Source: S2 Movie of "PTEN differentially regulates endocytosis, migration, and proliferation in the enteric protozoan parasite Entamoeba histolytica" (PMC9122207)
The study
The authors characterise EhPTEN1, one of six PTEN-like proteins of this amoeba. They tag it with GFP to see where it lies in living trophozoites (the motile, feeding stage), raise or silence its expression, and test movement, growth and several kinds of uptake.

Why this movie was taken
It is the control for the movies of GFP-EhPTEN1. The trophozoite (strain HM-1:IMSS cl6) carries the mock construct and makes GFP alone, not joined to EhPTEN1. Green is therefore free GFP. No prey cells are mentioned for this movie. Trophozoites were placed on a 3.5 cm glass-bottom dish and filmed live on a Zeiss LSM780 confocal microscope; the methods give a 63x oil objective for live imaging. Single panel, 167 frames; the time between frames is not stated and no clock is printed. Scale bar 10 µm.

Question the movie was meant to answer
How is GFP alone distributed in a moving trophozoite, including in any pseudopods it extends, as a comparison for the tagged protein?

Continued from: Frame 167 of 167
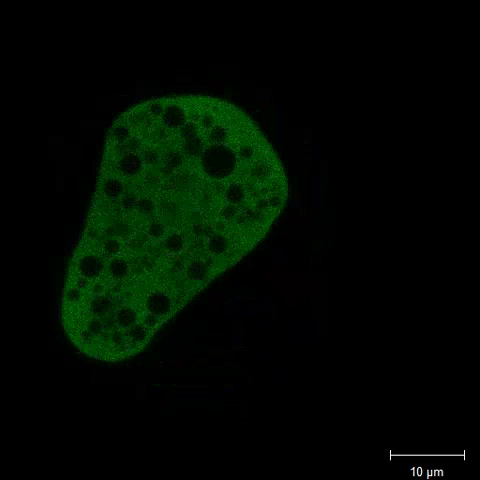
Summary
An *Entamoeba* trophozoite crawls by raising internal pressure, probably through actomyosin contraction, and letting cytoplasm burst through weakened cortex; other work on glass likewise describes blebs and pseudopods filled along a pressure gradient (PMC11302856). This cell did so repeatedly without holding one direction; no time interval is given, so times are frame numbers. It first extended two pseudopods at its lower end and merged them into one front (frames 6–24) while the top retracted. The top then protruded too (by frame 51), and the cell rounded up (frame 62). The former rear tried a finger and side bulges (frames 72–94) while mid-cell vacuoles streamed toward it, then inflated a large bulb (frame 100) that vacuoles entered, making it the main front (frames 104–115). A left outlet opened (frame 119), broadened, then retracted (by frame 151), and the lower left corner produced the largest pseudopod (frame 159), which drew the body into a wedge (frame 167). Most protrusions filled with GFP-containing fluid first and vacuoles later, while retreating margins and forward-moving vacuoles fitted contraction-driven flow.

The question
Free GFP is distributed throughout the cytosol, excluded from vacuoles, and enters every pseudopod seen, with no rim at the plasma membrane. The movie answers this clearly for this cell. Vacuole-free bulges look brighter than the body (frames 51, 100, 115), but their average dims as vacuoles enter (frames 94, 104, 110, 167), and retracting or non-protruding regions can be equally bright (frames 32, 94, 159, 167). Fresh pseudopods can also be dim (frames 72, 119). The answer is only partial on cause: vacuoles explain most of the dimming, but clear cytosol in fresh bulges still reaches about 1.4–1.6 times the clearest cytosol deep in the body, so unseen organelles or depth within the section must contribute. Taking the bright end of each region frame by frame, the outer 4 µm exceeds the interior by a median of 1.26 here, and the GFP-EhPTEN1 cell of the companion S1 Movie gives the same median. This coarse, one-cell-each comparison cannot settle enrichment, but free GFP alone clearly can make pseudopods bright.

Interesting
1. Vacuoles stop at a sharp inner border beneath new bulges, then enter, sometimes within a frame (frames 62–72, 83–94, 100–104). A remnant of old cortex may act as a temporary sieve. I am moderately confident; a narrow neck could also hold them back. Live F-actin and membrane markers, with actomyosin inhibitors, would test this.

2. Clear cytosol stays bright after vacuoles arrive. In the large pseudopod, average GFP falls about 40% between frames 101 and 110, but its clear gaps fall only about 17% and remain brighter than clear body cytosol. The sieve may also hold back organelles too small to see, which then mix in slowly. Confidence is low, since greater depth in the section would look similar. Three-dimensional imaging with a second inert label and an organelle marker would distinguish these.

3. Retracting flanks form lips and slits that smooth out (frames 24–51, 151–167). They are probably folds storing slack membrane, which later bulges could use; macropinocytosis is not excluded. A membrane dye with dextran in the medium would show whether any seal and take up fluid.

